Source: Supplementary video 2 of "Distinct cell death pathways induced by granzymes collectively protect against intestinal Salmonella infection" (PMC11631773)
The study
The authors use mice lacking granzyme A, granzyme B or both, and cell cultures, to ask what these proteases do in intestinal intraepithelial T lymphocytes (IEL), which sit between gut epithelial cells.

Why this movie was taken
Granzymes can cleave extracellular matrix, so IEL might need them to move. Here IEL from wild-type mice (co-housed with the double knockouts) are cultured with wild-type mouse small-intestinal organoids (enteroids); a companion movie uses double-knockout IEL. No bacteria are added. CD8α+ IEL were labelled with the dye CFSE (green); the grey image appears to be transmitted light. Single panel, live confocal imaging, 20X, about 48 h after plating. The supplement states one frame every 2.5 min for 90 min, but the file seems to hold more distinct frames than that; no clock is printed. Scale bar marked 5, unit not printed (probably µm).

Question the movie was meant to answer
Do the labelled IEL move in and around the organoids, and if so, how?

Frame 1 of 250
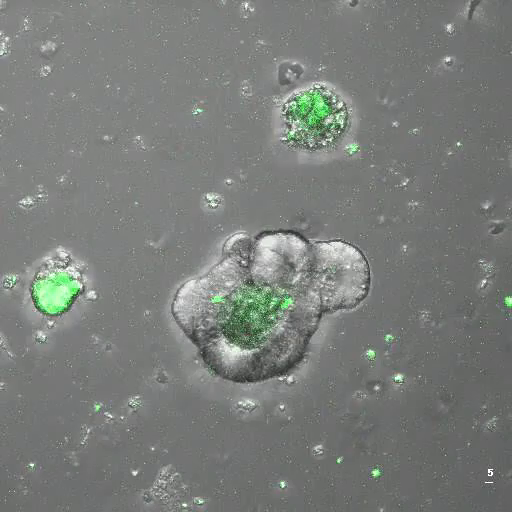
The enteroid is a closed sac of small-intestinal epithelium. Stem cells in its crypt-like buds normally renew the wall, and worn-out cells are shed into the central lumen. Its basal side faces the surrounding matrix, so an IEL added from outside must crawl through that matrix, cross the basement membrane and squeeze between epithelial cells. In the gut, CD8α+ IEL patrol this layer, using adhesion molecules such as CD103, which binds epithelial E-cadherin. The experiment asks whether wild-type IEL, which have granzymes A and B, move in this setting; the knockout movie is the comparison.

At the start, the large budded enteroid looks healthy, with a smooth, continuous wall. Two compact CFSE-bright bodies beside its lumen are probably IEL in or against the epithelium, although one image plane cannot rule out cells lying above or below. Other small labelled cells, about 6 µm across if the bar is 5 µm, lie scattered in the matrix, as expected for lymphocytes that have not joined an organoid. The dim, grainy signal filling the lumen more likely comes from shed, dead cells, through autofluorescence or released dye, than from living IEL. The two smaller, granular bodies with broad bright cores may be degenerating organoids or clumps of labelled cells. Motility cannot be judged yet.

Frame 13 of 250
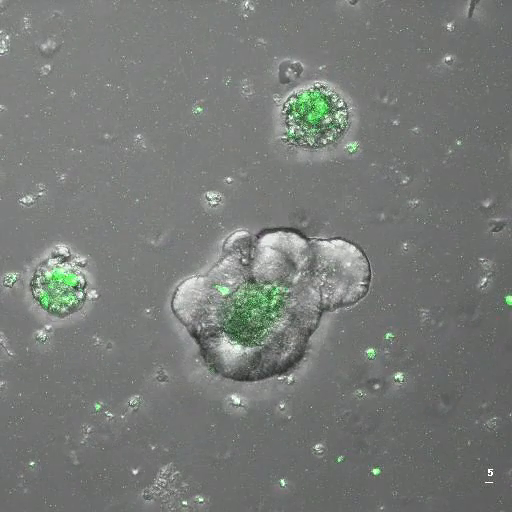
The IEL beside the enteroid's lumen is motile. It first shifts slightly toward the lumen and becomes more compact, then moves about one cell length along the luminal border toward the buds and stretches into a wedge. Its neighbours in the wall barely move, so drift cannot explain this. Short steps with shape changes fit actin-driven crawling, probably squeezing between epithelial cells, though the plane does not prove it is inside the layer. At the stated 2.5 min between images, and if the bar is 5 µm, it covers 5–6 µm per interval, or 2–3 µm/min. The second compact body across the lumen has faded into the grainy signal, so it probably left the focal plane, or it was never a distinct IEL.

The brightly labelled cells in the matrix stay put, perhaps held by the gel, inactive or dying. One refractile, barely labelled cell just below the enteroid does move, creeping about 7 µm past its underside as its neighbours hold still.

The small body on the left loses at least half the area of its bright core within one interval and becomes granular throughout. Its labelled contents were probably released through a rupture, although rotation or a focus change could look similar.

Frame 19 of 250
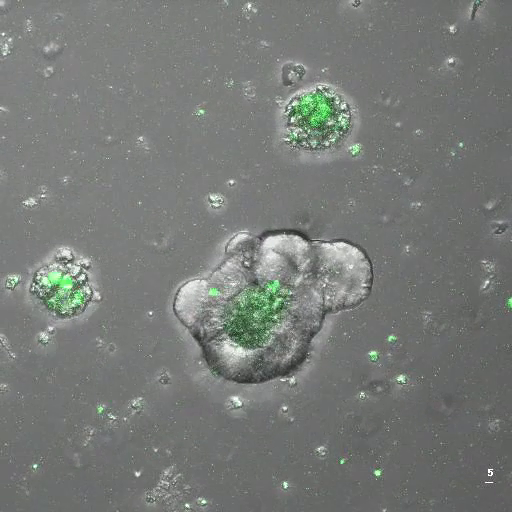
The IEL beside the lumen has turned back. After its move along the luminal border, it travels about one cell length away from the lumen toward the neighbouring bud, and its wedge shape shortens into a compact body. The matrix cells and enteroid wall shift together only slightly, so this is the cell's own movement. It ends up roughly where its narrow end had pointed, so that end was probably a probing protrusion rather than a trailing tail. Stepping back and forth fits local patrolling of the epithelium, as IEL do in the gut, but its depth is still unproven.

A compact bright body has reappeared across the lumen, at its border near the upper buds. This supports an IEL moving in and out of the focal plane, though it could be a different cell or regrouped luminal debris.

In the small left-hand body, the bright material now sits as two rounded masses, possibly labelled cells, and the outline is more ragged. The total signal has fallen again and none of the lost core has come back, which favours a ruptured organoid over one that has only rotated. The matrix cells remain stationary.

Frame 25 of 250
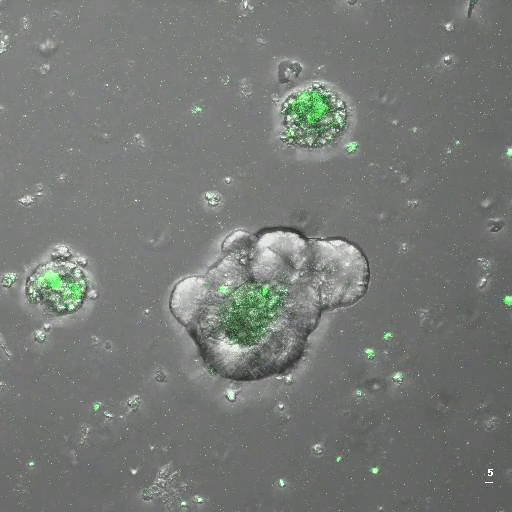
The IEL by the lumen reverses again. Allowing for a small drift that carries the enteroid and matrix cells together, it moves about one and a half cell lengths from the neighbouring bud back to the luminal border, roughly 9 µm if the bar is 5 µm. It also becomes dimmer and more ragged, probably because it changes shape and partly leaves the focal plane, since CFSE would not be lost this quickly. Repeated passes over the same short stretch strengthen the case for local patrolling. E-cadherin–CD103 contacts may assist it: in a similar organoid co-culture, IEL lacking CD103 made fewer tracks and crawled more slowly inside the epithelium [PMC8152227], so this pair seems to support crawling and not only to hold cells in place.

Across the lumen, the compact body now lies about 6 µm farther into the luminal signal, so a moving IEL and shifting debris both remain possible.

In the small left-hand body, the paired bright masses are replaced by one main mass and a separate bright patch, inside a rounder outline, so its remaining labelled contents still rearrange. The refractile, weakly labelled cell below the enteroid creeps about 3 µm nearer its wall; other matrix cells move only with the drift.

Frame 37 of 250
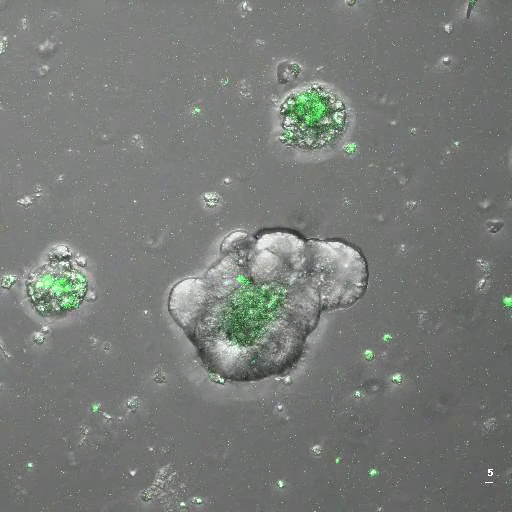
The IEL by the lumen keeps patrolling but now extends its range. It first moves about 9 µm (if the bar is 5 µm) away from the lumen toward the upper buds, becoming bright and two-lobed. It then turns and travels about 8 µm along the luminal border, stretching out. The wall barely moves, so this is active crawling at about 3–4 µm/min, taking 2.5 min per image. The two-lobed shape suggests squeezing through a narrow gap, probably between epithelial cells. Its recovered brightness supports focus or shape change, not dye loss, as the cause of its earlier dimming.

The refractile, weakly labelled cell below the enteroid speeds up and reaches the basal surface. It covers about 12 µm in two steps and is visible at an intermediate position, so this is one cell migrating through the matrix to the basement membrane. Its CFSE is barely above background, so whether it is an IEL is less sure. A faint labelled patch already lay on the wall just beyond its landing point; no entry is visible.

The compact body across the lumen fades again into the grainy signal. In the small left-hand body, the bright material spreads into a band. The bright matrix cells stay put.

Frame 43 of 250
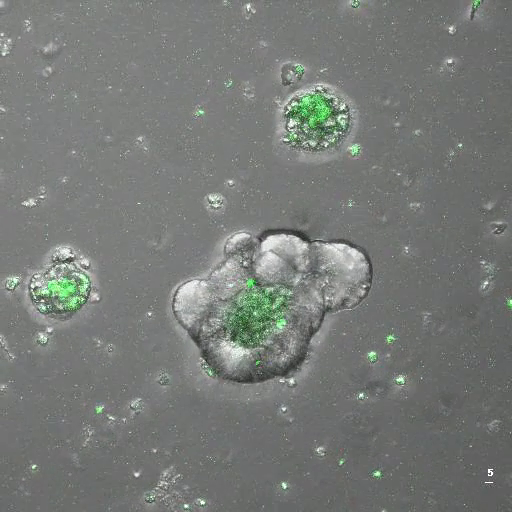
The weakly labelled cell that reached the enteroid's basal surface now crawls along the outside of the wall. It moves about 10 µm (if the bar is 5 µm) toward the left-hand bud, stretching parallel to the wall and passing over the faint labelled patch that was already there. The matrix cells show only the shared drift, so this is probably active migration guided by basement-membrane contact. It has not visibly entered the epithelium.

The IEL by the lumen advances only 2–3 µm and draws its elongated body into a compact, slightly spiky shape, as a crawling cell may do when it pauses or prepares to turn.

Across the lumen, a compact, lymphocyte-sized body appears at the border, well away from the upper buds. It is probably an IEL entering the focal plane, perhaps the one seen before, though luminal debris remains possible. A small labelled spot in the lower wall brightens without moving, so it may be a cell coming into focus. Another labelled cell brightens on the small clump beside the upper granular body, again by arriving or coming into focus. The small left-hand body's bright material gathers centrally again.

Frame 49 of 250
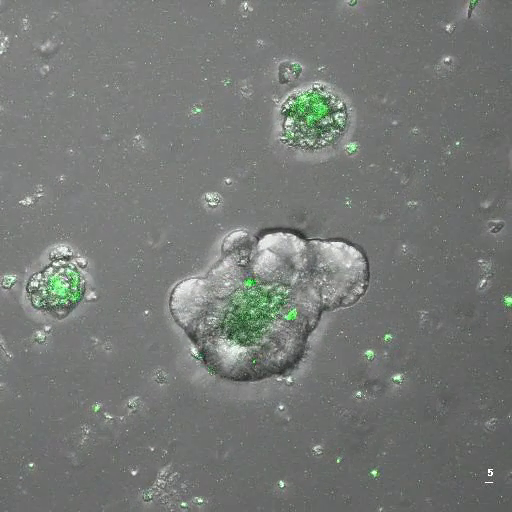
A second IEL now shows itself to be motile at the luminal border. After correction for the small shared drift, the compact body across the lumen moves about 9 µm (if the bar is 5 µm) away from the lumen toward the large bud on that side. It also brightens and stretches into a wedge. Directed movement with a shape change makes luminal debris unlikely. The cell is probably crawling between epithelial cells, although it could be above or below them. The first IEL barely advances but flattens from its spiky form, so it is still remodelling its cortex, probably during a pause.

On the enteroid's basal surface, the refractile, weakly labelled cell moves about 10 µm farther toward the left-hand bud and comes clear of the faint CFSE patch. That patch was on the wall before the cell arrived, so the two are separate bodies and the single-cell track still holds.

The wall spot and matrix cells move only with the drift. The small left-hand body's labelled contents rearrange again.

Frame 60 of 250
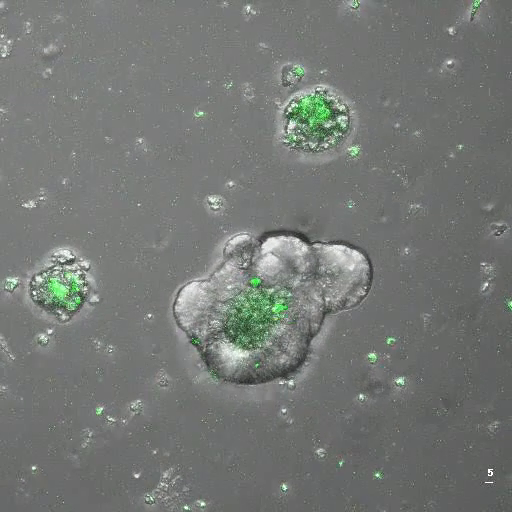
The second IEL, which had just moved toward the large bud, turns back. It first stretches into a rod with its narrow end pointing at the lumen. The cell body then follows, about 10 µm (if the bar is 5 µm), ending as an irregular, lobed shape at the luminal border. Extending a thin front and then pulling the body after it fits actin-driven squeezing through tight spaces, probably between epithelial cells. Both IEL have now reversed direction, so back-and-forth patrolling is not one cell's quirk. The first moves only about 3 µm toward the upper buds and becomes compact.

On the basal surface, the weakly labelled cell crawls another 10 µm or so toward the left-hand bud and now lies flush with the wall, at the crease beside that bud. As it arrives, its refractile outline disappears and its CFSE signal about doubles. It may be flattening into the crease, probing the basement membrane or coming into the focal plane; no entry is shown. The older patch behind it stays put.

The wall spot and most matrix cells only drift, while the left-hand body's labelled contents keep rearranging.

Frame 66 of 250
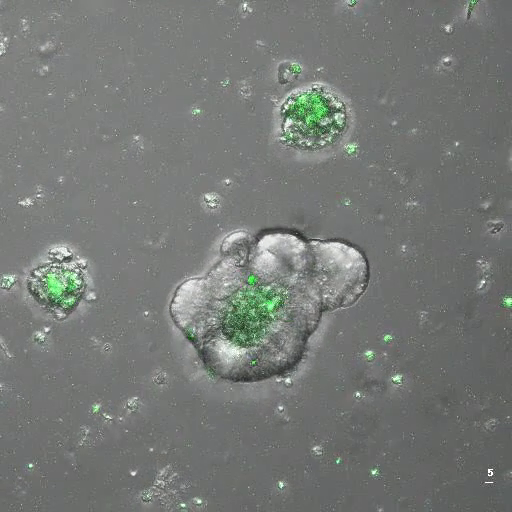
Both IEL at the lumen are still active but cover little ground, so this is a slow phase of patrolling. The second, which had just pulled back from the large bud, moves another 2–4 µm toward the lumen (if the bar is 5 µm) and draws its lobed body into a smoother wedge. Its edges now blend into the grainy luminal signal, probably because it is tilting or leaving the focal plane; the plane does not show whether it has entered the lumen. The first IEL moves only with the shared drift but changes from broad to compact and lobed, so its actin cortex is probably still remodelling while it stays put.

On the basal surface, the leading labelled body advances about 3 µm toward the left-hand bud, much less than before, and becomes dimmer and more spread along the wall. It may be flattening against the basement membrane or sliding out of focus; no crossing is visible.

The patch behind it, the wall spot and matrix cells only drift.

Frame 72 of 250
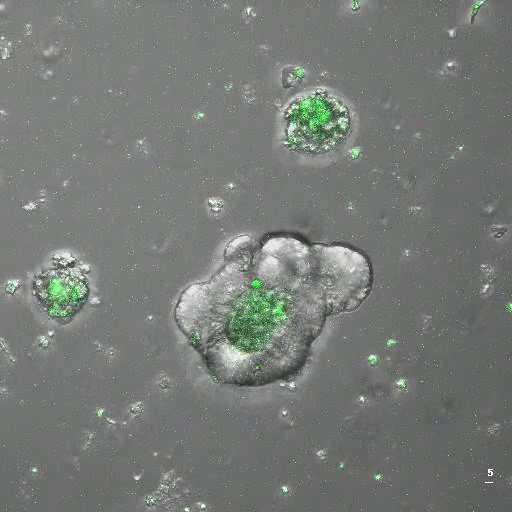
Both IEL by the lumen stay in a slow, local phase, changing shape more than position. The second stops approaching the lumen. After correction for the shared drift, it shifts back only about 3 µm toward the large bud (if the bar is 5 µm). Its smooth wedge becomes ragged and patchy and now lies more nearly along the luminal border. It is probably reorienting, perhaps as it probes between epithelial cells, though partial loss of focus could also break up its outline. This weakens any suggestion that it was passing into the lumen. The first IEL only drifts but changes from lobed to a compact oval, consistent with cortical remodelling during a pause.

On the basal surface, the leading labelled body stops advancing and stays stretched along the wall. It may be adhering to the basement membrane, but it shows no crossing. The patch behind it, the wall spot and most matrix cells only drift, while the small left-hand body's labelled contents rearrange again.

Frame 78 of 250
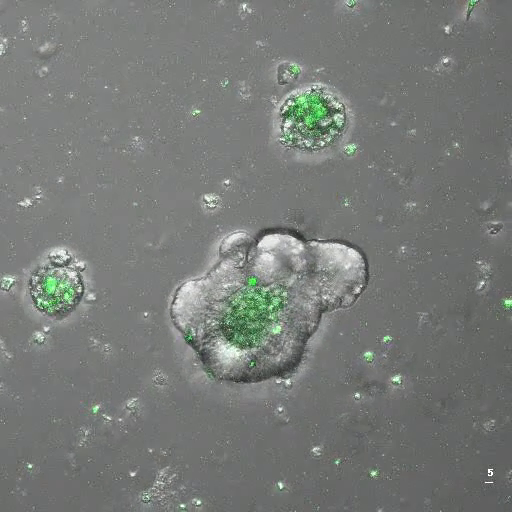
The second IEL leaves its slow phase and crawls along the luminal border, away from the upper buds and toward the lower wall. After correction for the shared drift, it covers about 12 µm (if the bar is 5 µm), one of its longer moves so far. Its ragged, stretched body becomes compact and rounded at the new position. It had just turned to lie along this border, so the earlier change was probably repolarization before a step rather than mere loss of focus. A different cell coming into focus as the first one faded could look similar. The route is compatible with crawling between epithelial cells, but also with movement just inside the lumen.

The first IEL stays within about 1 µm and remains compact, so the two cells pause and move independently. The leading basal body holds its place on the wall, with no crossing visible. The patch behind it, the wall spot and most matrix cells only drift. In the small left-hand body, the labelled contents split into two masses again.

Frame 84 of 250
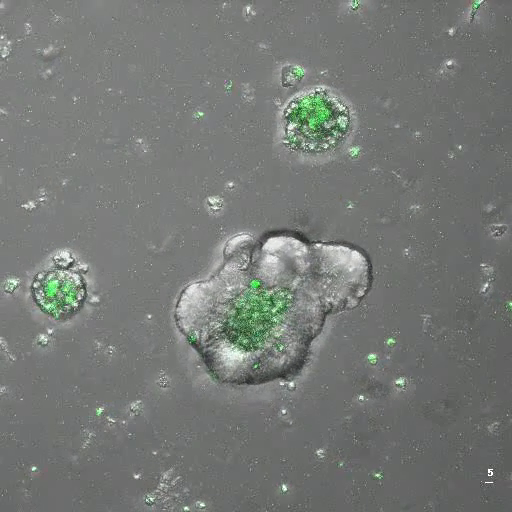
The second IEL appears to keep crawling in the direction of its last step, now leaving the luminal border for the lower wall. After correction for the shared drift, it covers about 9 µm (if the bar is 5 µm), so two steps run in the same direction without the reversal seen earlier. Its compact, bright body becomes a dim, uneven ring, probably because it flattens or moves partly out of the focal plane. A faint patch remains near its old position, perhaps a trailing part of the cell or unrelated material. A different cell coming into view is also possible. Movement away from the lumen favours a route between epithelial cells over one inside the cavity, but its depth remains unproven.

The first IEL rounds up slightly without advancing, so its pause continues. The leading basal body still holds its place on the wall without visible crossing. The wall spot and most matrix cells only drift.

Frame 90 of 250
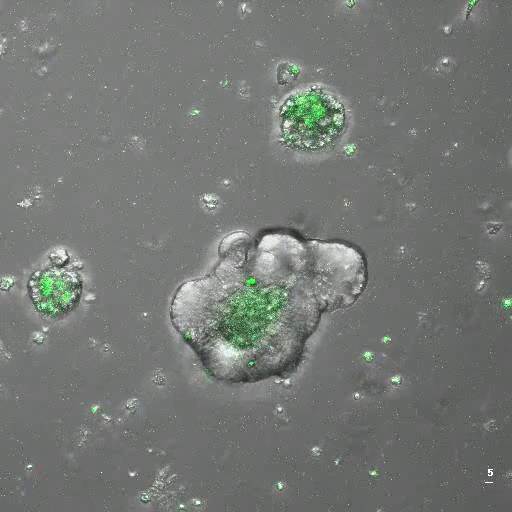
The second IEL has probably crawled up or down through the epithelium and out of the focal plane. The dim ring it formed in the lower wall is gone, and only a pale, indistinct patch remains nearby. No comparable labelled cell appears next to that spot. Its fading before it vanished fits a gradual move out of focus, and CFSE would not be lost this fast unless the cell burst, of which there is no sign. The disappearance shows that this cell's path is three-dimensional, so distances measured in this plane probably underestimate its movement.

The wall spot becomes slightly brighter and more compact but moves only with the shared drift. It was already there before the second IEL vanished, so it is probably a separate cell. The first IEL also only drifts, and its rounded body becomes a little broader and more irregular, so it may still be remodelling its cortex during a long pause. The leading basal body dims but holds its place, with no crossing visible.

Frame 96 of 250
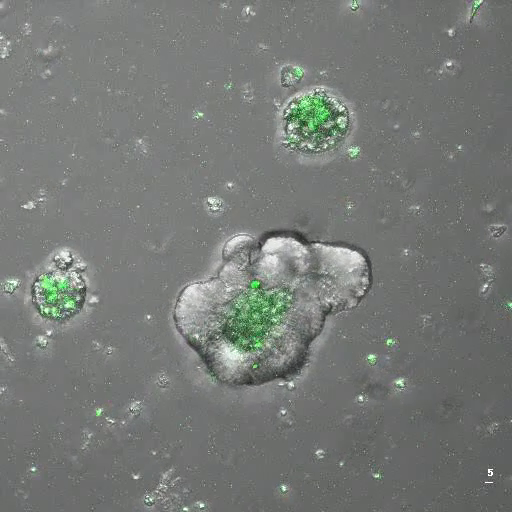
The cell on the basal surface has now probably crawled out of the focal plane, as the second IEL did in the wall. Its CFSE signal, already dimming, falls to a faint speck at the same point on the wall, while the patch behind it persists, so general bleaching is unlikely. It could have moved around the enteroid's curved surface or started to enter the epithelium; this plane shows neither.

A small bright patch appears at the lower luminal border, above the wall spot. It may be the second IEL returning to focus near where it was lost, which would fit three-dimensional patrolling, but another IEL or regrouped luminal debris could look the same.

The first IEL moves only with the shared drift and rounds into a smooth, compact body, so its pause continues, probably with its protrusions withdrawn. The wall spot and matrix cells only drift, while the small left-hand body's labelled contents regroup into several clumps.

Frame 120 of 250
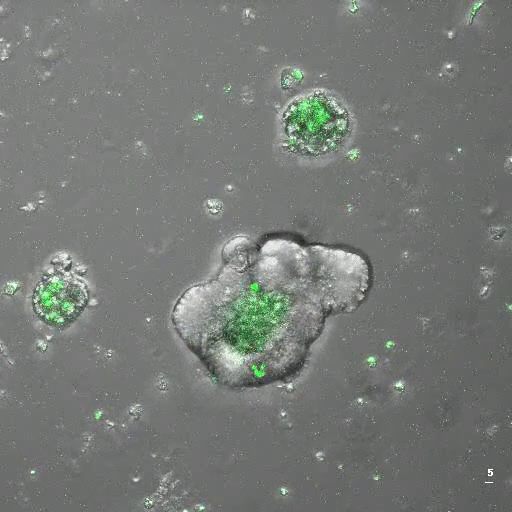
An IEL crawls from the luminal border into the lower wall, up to and past the small wall spot. The bright patch that had appeared at the border is lost from there as an elongated labelled body forms between that point and the spot. The body then contracts into a compact mass over the spot, moves about 6 µm beyond it as a separate, irregular body while the spot stays visible in place, and finally spreads back against the spot, so that together they form a V. After drift correction, the path is about 25 µm over some 10 min, for a net shift of about 16 µm (if the bar is 5 µm). Stretching, contracting and spreading fit an actin-driven cell squeezing between epithelial cells, and make luminal debris unlikely for that patch. It may be the second IEL returning to focus, but its identity was lost during the gap. The spot is probably a separate, stationary body, such as a cell mostly out of focus or a fragment, so the V is more likely contact between two bodies than one branched cell.

The first IEL only drifts and roughens its rounded outline, prolonging its pause. The luminal signal has been brightening slowly and is now about 30% above its starting level, although the first IEL does not brighten. The lost basal cell has not clearly returned, and most matrix cells only drift.

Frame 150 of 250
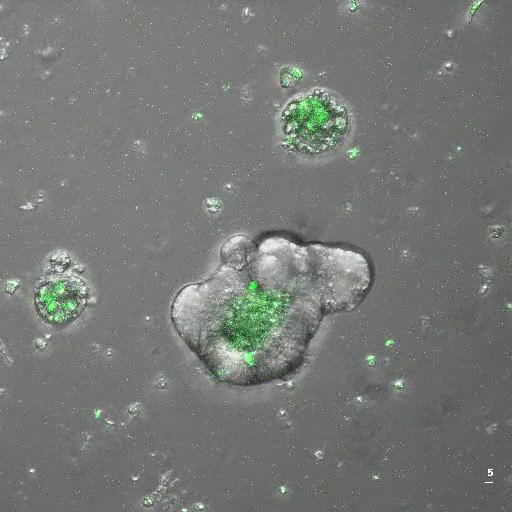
The IEL in the lower wall draws together and crawls back toward the lumen, another reversal like those of both patrolling cells seen earlier. It pulls into one compact body over the wall spot and stretches into a wedge. The cell next flattens crosswise near the basal side, dims into a diffuse patch, and finally re-forms as a tapered body at the luminal border. The net shift is about 9 µm after drift correction (if the bar is 5 µm). It probably repolarized between epithelial cells; the diffuse patch is more likely a thin, tilted cell partly out of the focal plane than a cell breaking up.

The wall spot separates from the IEL as the cell moves away, and it sits where it was before the IEL came. The earlier V was therefore two bodies in contact. The IEL passes back and forth over the spot without carrying it along, so the spot is probably fixed in the wall or lies at another depth.

The first IEL only drifts, with minor shape changes, so its long pause continues. On the basal surface, the faint labelled patch broadens along the wall, perhaps because it spreads or the lost basal cell partly returns to focus. The matrix cells mostly stay put.

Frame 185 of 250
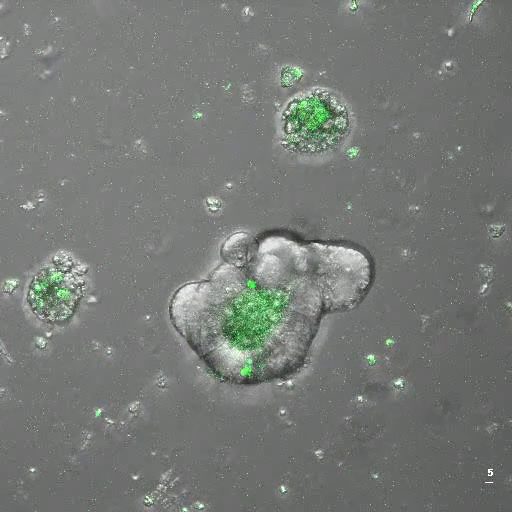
The IEL in the lower wall enters a fast phase, with repeated reversals that leave it close to where it started. It spreads and stretches from the luminal border toward the left-hand bud, then becomes compact near the basal side. After backing toward the lumen, it turns basally again and finally moves back along the wall, ending elongated beside the wall spot. If one cell made the whole trip, its path was about 40 µm (if the bar is 5 µm) in about 15 min, near 3 µm/min, for a net shift of only 8–9 µm. That fits local patrolling, probably within gaps between epithelial cells and confined by the basement membrane; no exit is visible.

The wall spot stays in place while the main body is away, so it is not the IEL's trailing part. It creeps only 1–2 µm toward the lumen, far less than the IEL.

The first IEL only drifts. The luminal signal keeps rising and is now about half as bright again as at the start. The small left-hand body becomes oval and shifts beyond the drift as its separate, lymphocyte-sized labelled masses rearrange, but its bright area falls by about half. Live IEL could be moving inside it, or a damaged organoid could still be disintegrating and losing dye.

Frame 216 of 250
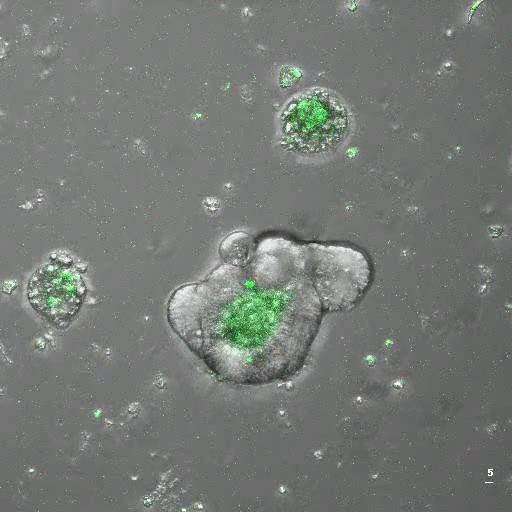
The IEL in the lower wall probably crawls out of the focal plane again, as the second IEL did earlier. It stretches basally into a bent, narrow body without shifting its centre. The bright body then vanishes, leaving for one image a diffuse patch about 8 µm nearer the lumen (if the bar is 5 µm), beside the wall spot. That patch is gone in the next image and only the spot remains. The first IEL stays just as bright, so general bleaching or a large focus shift is unlikely. The order, basal stretching and then a fading patch on the luminal side, fits a retreat toward the lumen on the way out of focus. No exit across the basal surface is visible.

The first IEL only drifts and broadens slightly, so its pause continues. In the small left-hand body, labelled masses spread into an arc and then regroup, while the outline tapers at its lower end. Its signal has less than half of its starting strength, so a degenerating organoid that is losing its contents is more likely than a stable one deformed by motile IEL. The luminal signal of the large enteroid is still rising.

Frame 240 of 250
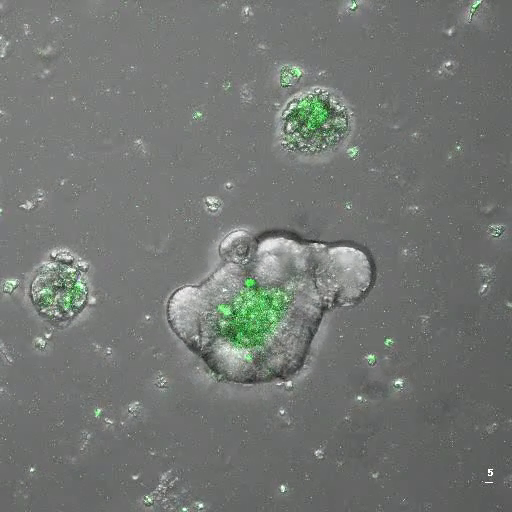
An IEL appears within the luminal signal, then crawls out of the signal's edge into the wall facing the left-hand bud. No distinct body is there at first. It shows up faintly over the middle of the signal, brightens as it moves about 7 µm (if the bar is 5 µm) toward that bud, and moves about 10 µm more into the wall, becoming elongated with uneven lobes. The first IEL stays still throughout. That is about 17 µm in some 5 min, near 3.5 µm/min. It probably rose or sank into the focal plane and is now squeezing between epithelial cells. Its start over the signal does not prove it was inside the lumen. It could be the IEL lost from the lower wall, but that was over 30 µm away and its route was unseen, so another cell is equally possible. The lower-wall spot persists, so it is not part of this new body.

The first IEL only rounds up, still paused. The luminal signal is now nearly twice its starting level. In the small left-hand body, labelled masses gather on opposite sides and the tapered outline becomes rounder, while its low signal does not recover. The large enteroid's wall stays continuous, although the neck of its large bud sharpens slightly, perhaps through slow epithelial folding.

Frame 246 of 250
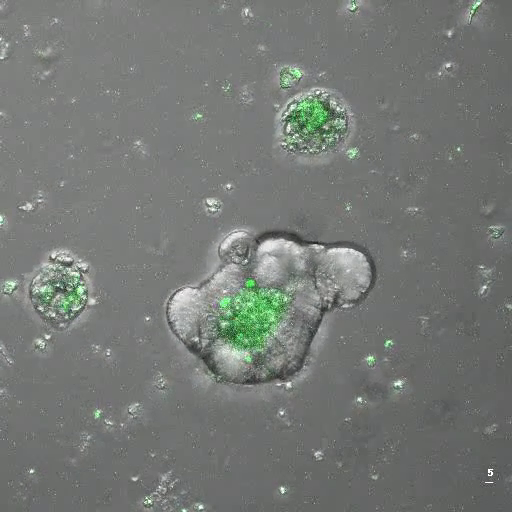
The IEL that came out of the luminal signal keeps crawling, but turns along the luminal border toward the upper buds and the paused first IEL. It moves about 5 µm after drift correction (if the bar is 5 µm), or about 2 µm/min, roughly half its pace of the step before. Its elongated, lobed body becomes compact, as expected when a squeezing T cell withdraws its protrusions and its rear catches up. The turn away from the left-hand bud fits local patrolling along the epithelium rather than a direct route out, though its depth remains unproven.

The first IEL stays rounded and paused, and the lower-wall spot only drifts, so motility still differs between cells at the same moment. In the small left-hand body, labelled masses loosen and regroup with little change in outline. Labelled bodies in the matrix, including those at the edges of the field, move only with the shared drift. Whether such movement needs granzymes depends on the knockout comparison.

